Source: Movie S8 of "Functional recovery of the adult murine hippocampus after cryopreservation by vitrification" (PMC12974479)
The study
The authors load adult mouse (C57BL/6J) brain slices with a cryoprotectant mixture called V3 (dimethyl sulfoxide, ethylene glycol, formamide, polyvinylpyrrolidone), cool them to cryogenic temperature, rewarm them, and test the tissue's structure, metabolism and electrical activity. The final V3 concentration and the rewarming speed are varied across a series of movies.

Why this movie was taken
It belongs to the rapid-rewarming series. A slice (horizontal, containing the hippocampus, 350 µm thick in the standard protocol) was loaded with 56% w/v V3, cooled, and then rewarmed by covering it with 52% w/v V3 solution at -10 °C. Single view, stereomicroscope, lit from behind, no fluorescent marker. The slice lies on a mesh; mesh size 74 µm gives the scale. The authors use appearance as the readout: transparent tissue is taken as glass-like, dull or opaque tissue as containing ice crystals. No clock is printed, and the frame interval and real duration are not stated; many frames are repeats.

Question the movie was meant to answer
At this V3 concentration, is there visible evidence of ice in the slice before or during rapid rewarming, and does its appearance change?

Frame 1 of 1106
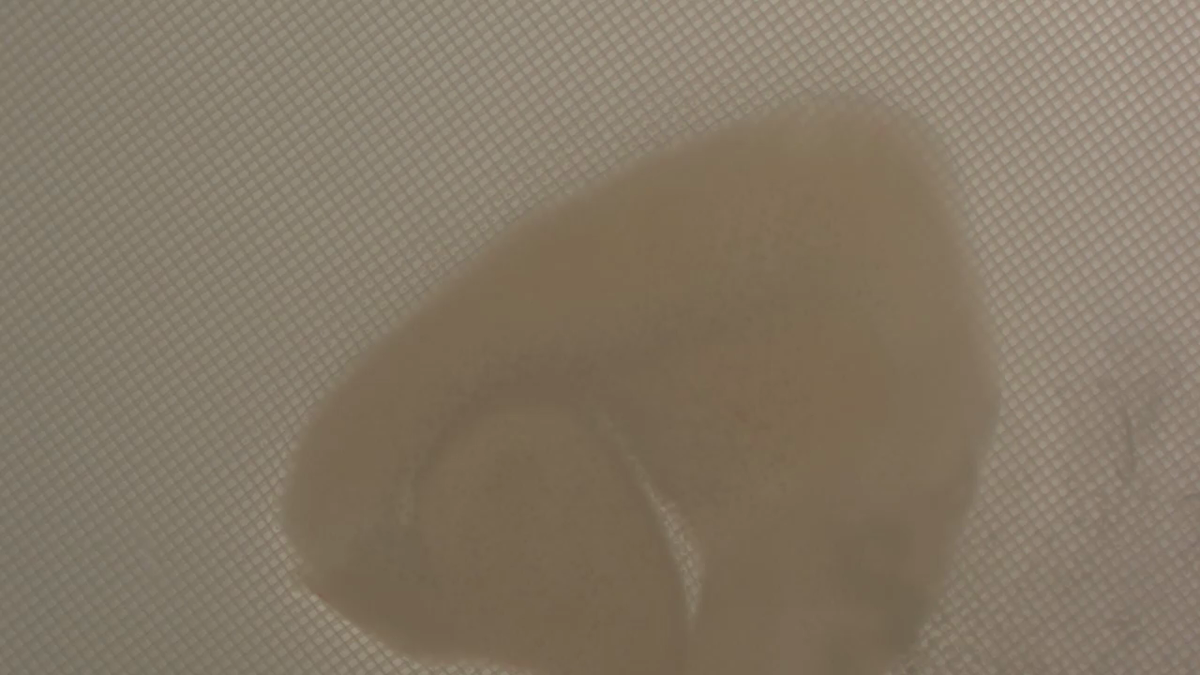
This is a living-tissue slice in which neurons, glia and their processes are densely packed in the cortex and hippocampus, with myelinated tracts between them. Normally, membrane pumps and synapses depend on intact membranes and liquid water, and ice threatens both: growing crystals concentrate solutes, draw water from cells and can tear the neuropil. V3 replaces much of that water with permeating solutes, while the polymer probably stays mostly outside cells. Above a sufficient concentration, the remaining fluid can become glass on cooling. Rewarming is a second danger, because small nuclei can grow into crystals before the tissue reaches its melting point. The experiment asks whether 56% V3 with fast rewarming avoids this.

The slice is intact, without visible fractures or a crystal front, but it is not uniform. Most of it transmits a muted light. Darker bands, probably fiber tracts in which myelin scatters light, curve around a rounded region likely belonging to the hippocampal formation, and mesh shows only through the cleft beside it, probably part of the lateral ventricle. Sharply bounded, lobed dark patches, half a millimetre or so across, lie against the straighter margin, and a broader one lies between the hippocampal region and the outer surface. In vitrified liver slices, ice-free tissue is transparent and frozen tissue opaque [PMC12821208], so the lobed patches, which do not follow the tracts, could be ice formed on cooling where V3 loading was low. Fine dark specks also dot the tissue; some continue onto the mesh, as does a hazy area beside the slice, which fits surface frost. One frame cannot separate these, nor confirm the temperature.

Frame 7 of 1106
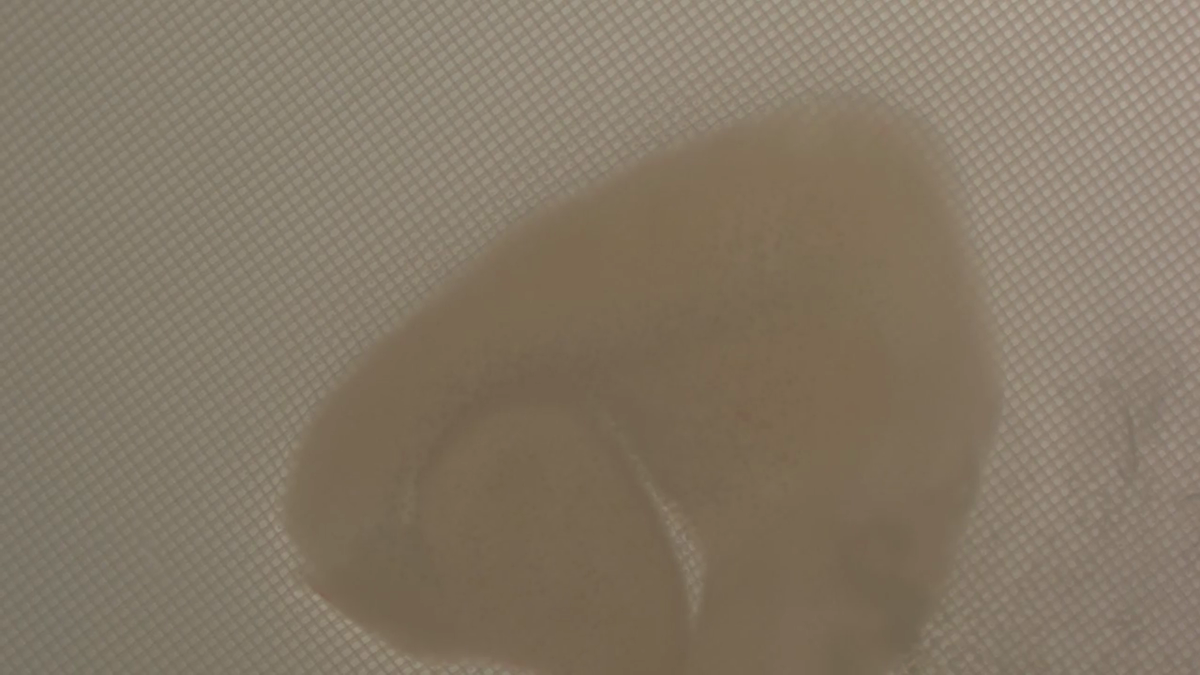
The tissue has not visibly changed. The cortex keeps the same muted transmission, the darker bands still curve around the presumed hippocampal region, and the cleft beside it has neither widened nor closed, so the slice shows no swelling, shrinkage or cracking. If ice were growing through the neuropil, the many new crystal–solution boundaries should scatter light and, with light coming from behind, darken the slice as a spreading front or patch by patch. No front appears, and the dark patches already present keep their outlines and contrast.

This steadiness argues only against rapid crystal growth during this short stretch of unknown duration, which may include repeated frames. A stable glass, a cold viscous liquid, or ice already present and not growing could all look this constant. Clearing or clouding as the slice warms would be more informative.

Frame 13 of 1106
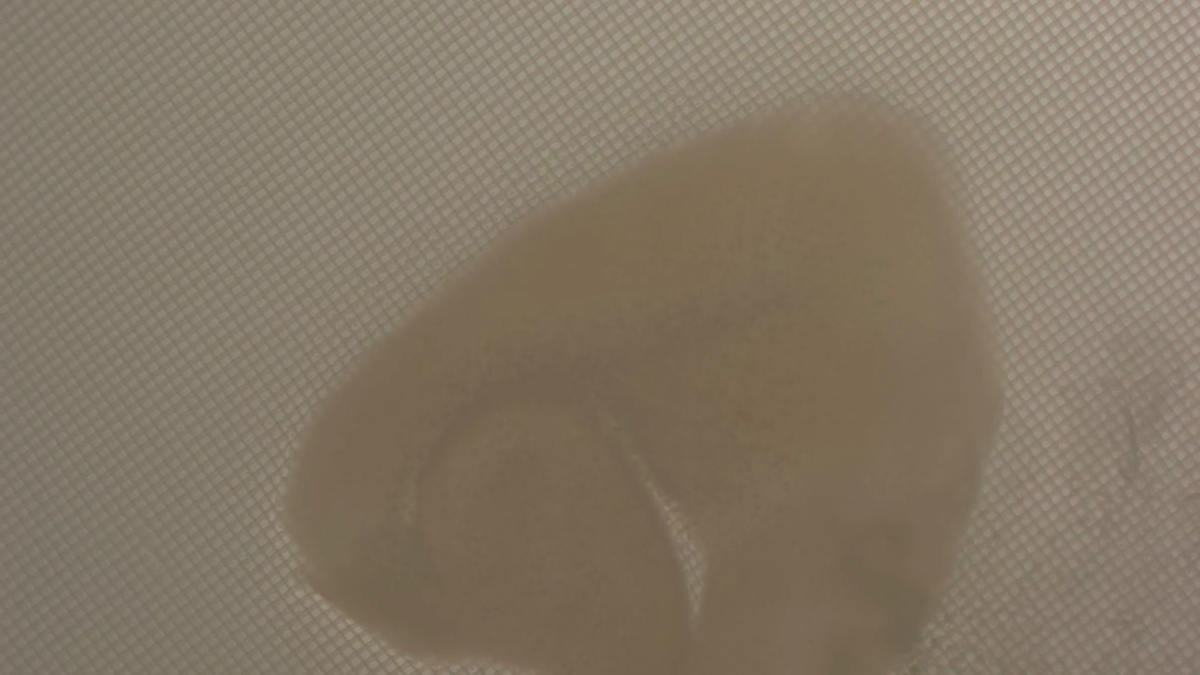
The slice again holds steady. The cortex, the darker bands and the presumed hippocampal region transmit light as before, and the cleft and outer margin keep their shape, so neither ice growth nor clearing is detectable in the tissue. The lobed dark patches neither spread nor shrink, and slight differences in fine texture within the cortex do not persist or spread, so they are not evidence of crystals forming or melting.

The lack of swelling or shrinkage also gives no sign of large net water movement. That would be expected if cold, viscous V3 were limiting diffusion, but so short an interval could hide slower osmotic exchange, and the frames do not show whether the rewarming solution has reached the slice.

The hazy patch with a dark streak on the mesh beside the slice is also unchanged. It could be debris, a surface mark or frost, and similar haze lies on the mesh beside a slice the authors score as ice-free, so it says little about the tissue.

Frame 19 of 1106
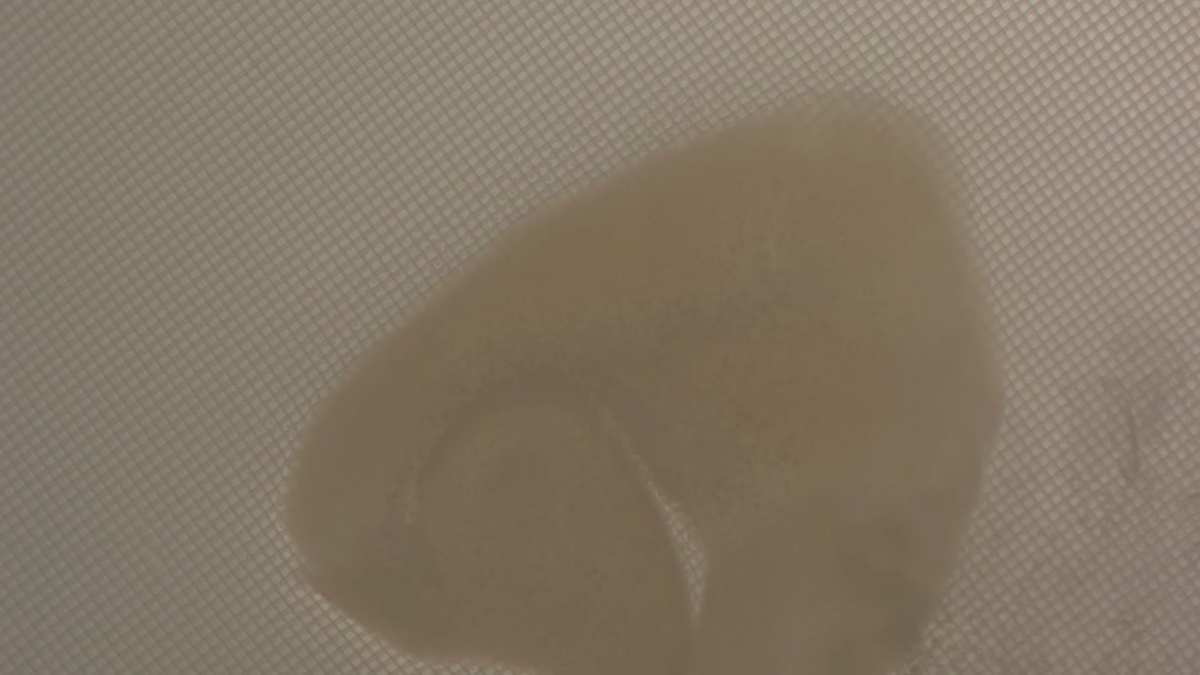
The slice still shows no ice growth, melting or clearing. The cortex and presumed hippocampal region transmit light as before, the dark patches keep their outlines, and the margin and cleft hold their shape. Faint changes in grain around the darker bands come and go without a consistent direction, so they do not track a process in the tissue.

The rim is a useful place to look, because heat and solution from the bath should reach exposed surfaces and edges first. Much of this smooth outer curve is probably the natural cortical surface; the cut faces are mainly the broad ones facing and opposite the viewer. Any crystals that grew or melted at the rim on warming would probably change it before the interior, though the broad faces of so thin a slice would also warm quickly. The rim stays as soft and as translucent as before. Either the tissue has not yet begun to warm appreciably, or it is warming without a visible phase change; the frames cannot say which.

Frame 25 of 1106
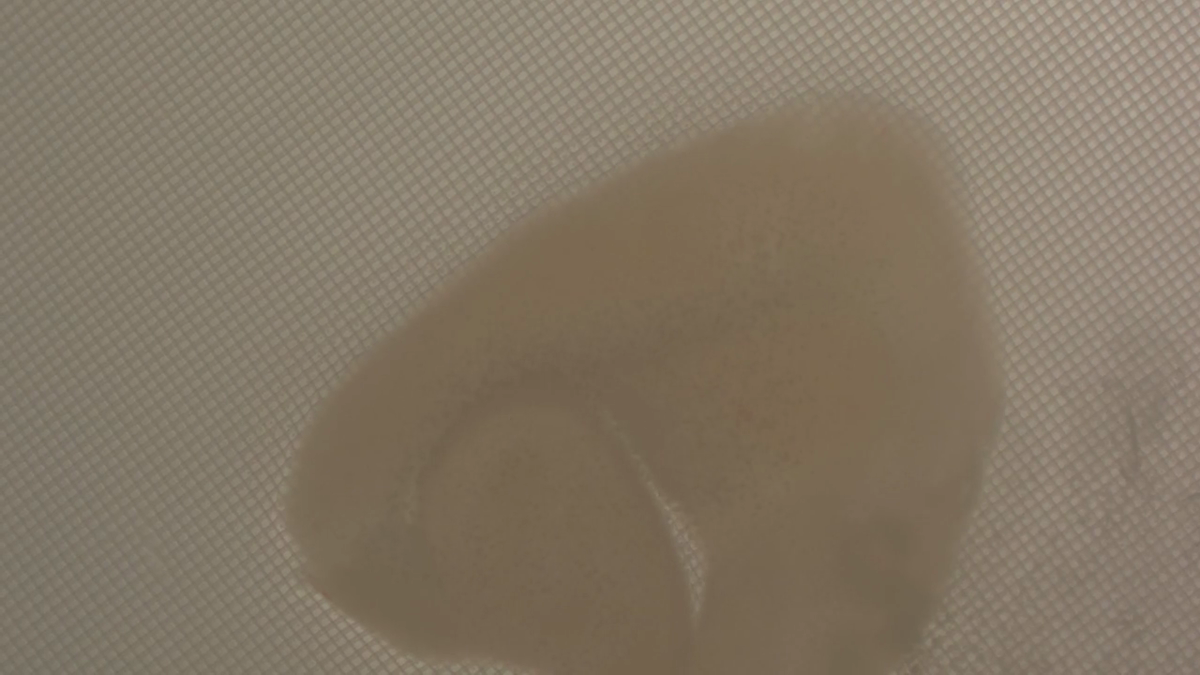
The slice remains unchanged: the cortex, the darker bands and the presumed hippocampal region keep their relative transmission, and the cleft and rim hold their shape, so there is still no visible ice growth, melting or volume change. Small shifts in tint and grain across the cortex do not build up in any direction, so I do not read them as a tissue response.

The regional pattern is informative. Myelinated tracts and cell-rich grey matter differ in water and lipid content and may take up V3 at different rates, so an underloaded region would probably be the first to cloud. The lobed dark patches against the straighter margin are candidates: they are darker than the tissue around them, have sharp borders and cut across the tract pattern. In a vitrified pig liver, ice was likewise confined to tissue that presumably had not equilibrated with the cryoprotectant [PMC12474906]. Here the patches do not grow, so if they are ice, it formed before this recording and is not spreading now. Frost on the surface remains possible.

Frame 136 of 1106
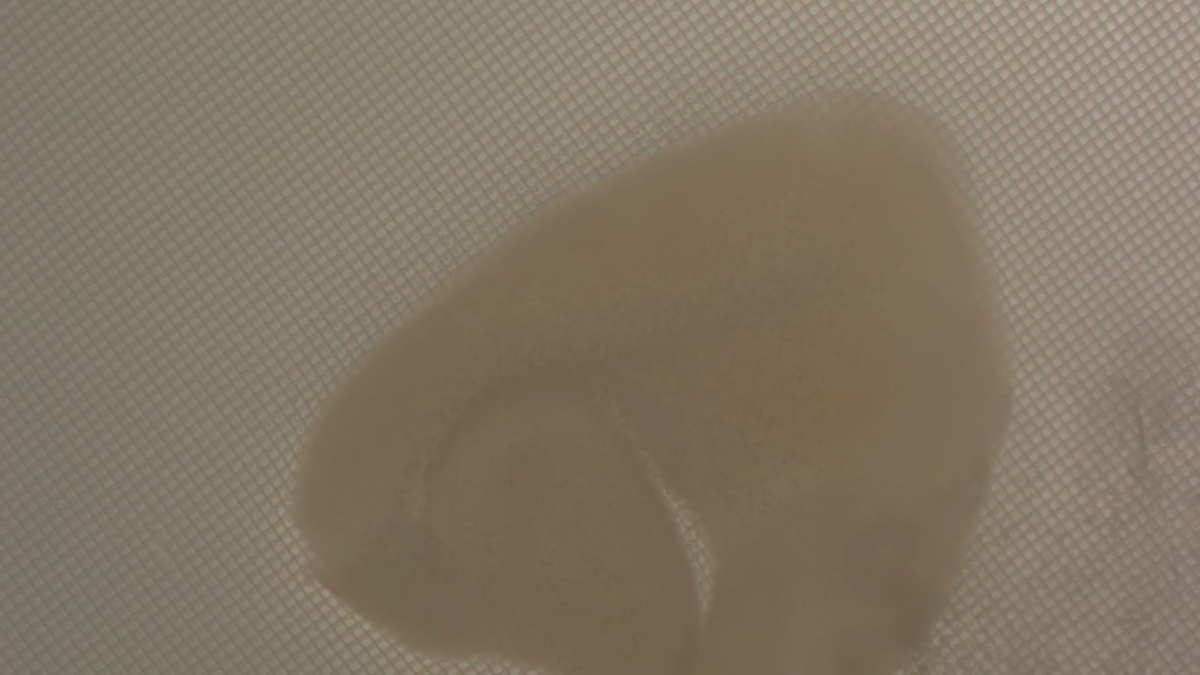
The tissue still shows no ice growth, melting or clearing, and this stretch is much longer in frames than the earlier ones, so the steadiness carries somewhat more weight. The cortex stays evenly translucent, the darker bands around the presumed hippocampal region keep their contrast, and no front enters from the rim. The lobed dark patches persist with nearly the same area. The tissue dims by only about 1% relative to bare mesh, whereas in another 56% slice from this study, warmed slowly, crystallization cuts transmission by about a quarter.

The slice, mesh and neighbouring dark streak move sideways together by about one mesh spacing, so the specimen or view was nudged; the tissue did not creep. The slice's width and the cleft hold through that shift, so there is no detectable in-plane swelling or shrinkage, although thickness is not visible. Probably little net water has crossed the membranes, but balanced exchange of water and cryoprotectant would look the same.

A mostly glassy slice with small, static regions of ice fits, but surface frost over an ice-free slice, or unchanging fine ice throughout, remains possible. No visible change in the tissue marks the arrival of the rewarming solution.

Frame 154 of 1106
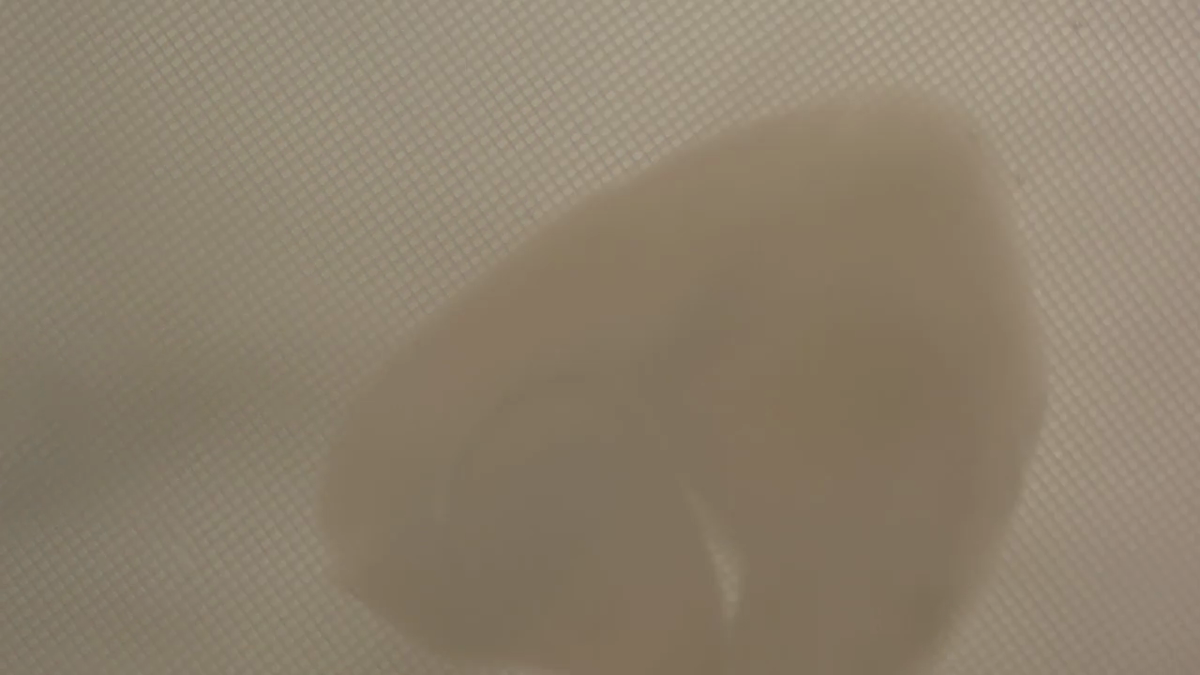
Rewarming begins here: a pipette delivers what is presumably the 52% V3 at -10 °C, and its liquid edge sweeps across the slice within a few frames. Heat should cross such thin tissue in about a second, far ahead of solute exchange, carrying any glass through the temperatures where nuclei can grow and any ice toward melting. The main tissue change is the loss of the lobed dark patches against the straighter margin. They can still be made out while liquid spreads over neighbouring parts of the slice, then only a remnant at the edge is left by the end. Melting of ice formed on cooling is a likely cause; wetting away surface frost is the main alternative. No cloudy wave follows the liquid across the exposed tissue, but the pipette hides part of the cortex and the view jumps abruptly near the end, so a brief episode could be missed.

The slice is intact and looks lighter and smoother, with fainter tract bands. The mesh beside it also loses detail, and slices the authors score as ice-free lighten when flooded too, so this general lightening is probably mostly wetting and a hazier view. The slice stays displaced by two to three mesh spacings, so it or the view was moved; I would not read this as swelling.

The earlier stillness therefore describes the slice before this solution arrived, not stability during rewarming. The neighbouring streak has gone, suggesting removable surface material or local frost.

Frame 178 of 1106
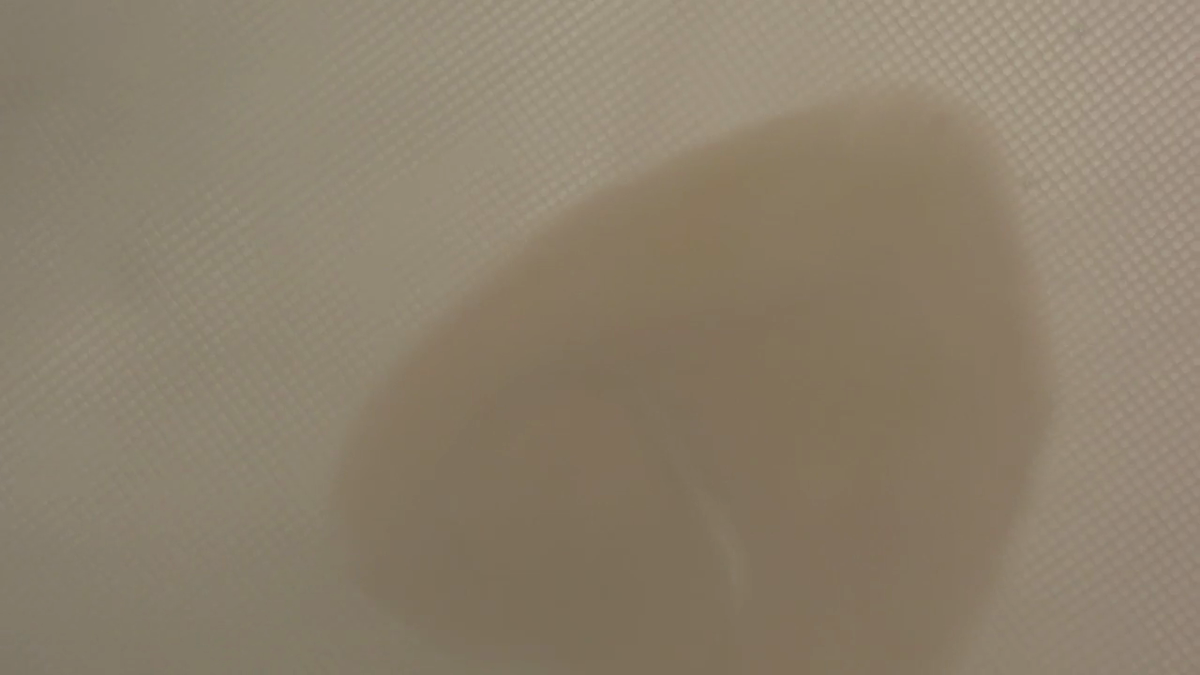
The slice is still being flooded and warmed, and its tissue comes through without clouding. The remnant of the lobed dark patches at the straighter margin disappears within the first few frames and leaves tissue as light as its neighbours. The loss fits the last of some local ice melting, or of surface frost being wetted away, as the tissue approaches bath temperature. Dark bands cross the cortex and presumed hippocampal region, but they also cross the bare mesh and clear within a few frames, so they are moving liquid and pipette shadow, not crystals growing in the neuropil. Ice formed on warming could also melt again quickly, so an episode hidden under these shadows cannot be excluded.

By the end, the cortex is evenly translucent and the tract bands and cleft are fainter. The mesh beside the slice has blurred too, so this probably reflects the view through deeper, unevenly mixed liquid rather than clearing of the tissue or closure of the cleft.

The slice keeps its outline with no cracks and only a slight shift. The 52% bath is slightly more dilute than the 56% load, so water should tend to enter, but cold and viscosity probably slow that exchange; no clear swelling is visible.

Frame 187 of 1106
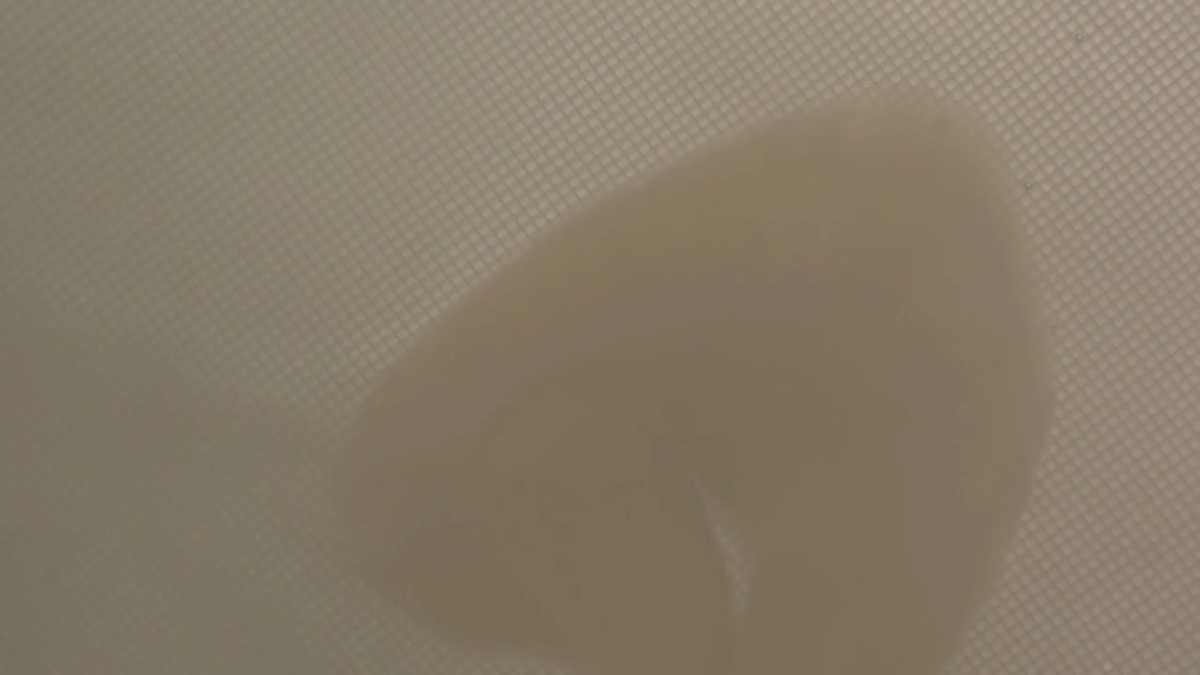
The slice passes through the mixing stage of rewarming with no sign of ice forming or melting. The cleft beside the presumed hippocampal region and the curved tract band around it come back into view as the mesh alongside sharpens, and mesh shows through the cleft again. This supports my earlier reading that their fading was optical: the cleft never closed, and the tract was not cleared. The faint darkening near the cleft's upper end is too weak and brief to call crystal growth, while a drifting shadow beside the slice lies over bare mesh, so it probably belongs to unevenly mixed liquid.

The 52% bath is liquid at -10 °C, so tissue truly loaded to 56% should melt below that temperature. Once it warms that far, ice would be unstable, and widespread melting should brighten the slice. No such brightening appears, which favours little ice now, though earlier transient ice remains possible. The steady outline gives no evidence of swelling; membrane pumps are probably almost idle at this temperature, so slow passive exchange would dominate.

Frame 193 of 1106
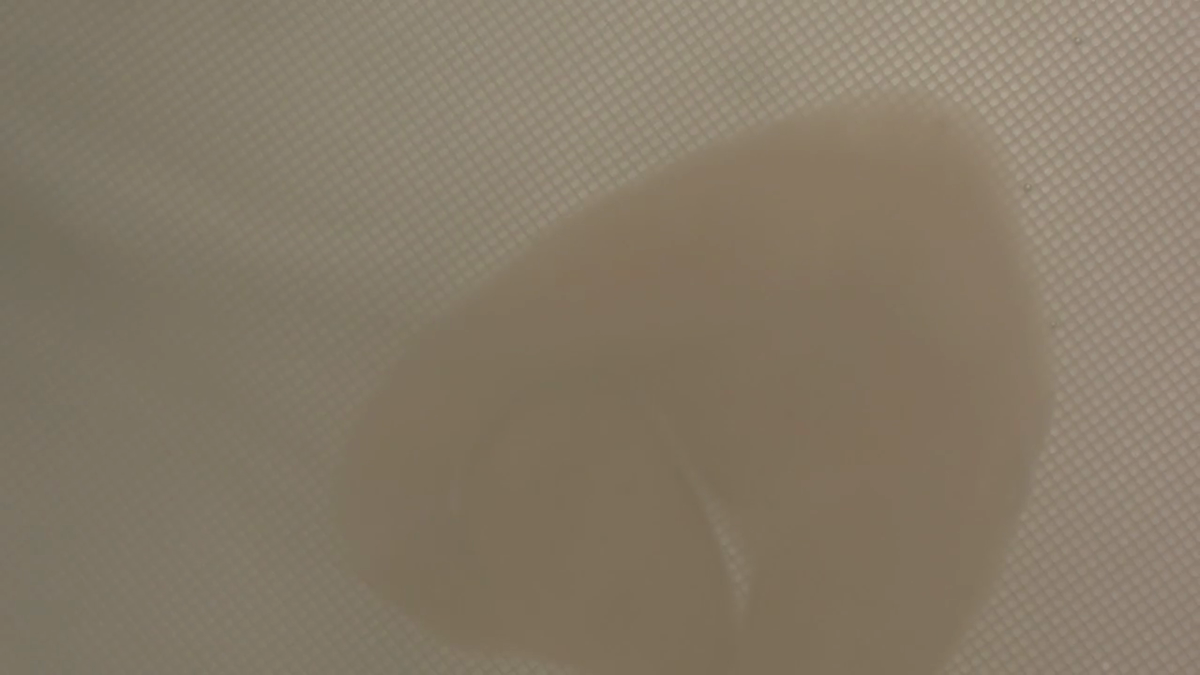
The slice stays intact and evenly translucent as the bath mixes around it, with no sign of ice forming or melting. The faint darkening near the cleft's upper end fades within a few frames without spreading, which supports my reading that it was not growing ice. The tract band fades again while mesh stays visible in the cleft. Its contrast has now come and gone, so this is more likely uneven optical blur than a change in myelin.

The moving shadow lies mainly over bare mesh beside the slice and shifts from frame to frame, as expected where liquids of different concentration or temperature bend light. Such mixing would renew solution at the tissue surface, but solute must still diffuse through the neuropil, probably over minutes or longer in cold, viscous V3. The steady outline fits little net water entry so far.

The absence of further brightening suggests only that little ice is left to melt by now; the dark patches were lost earlier, as the liquid arrived.

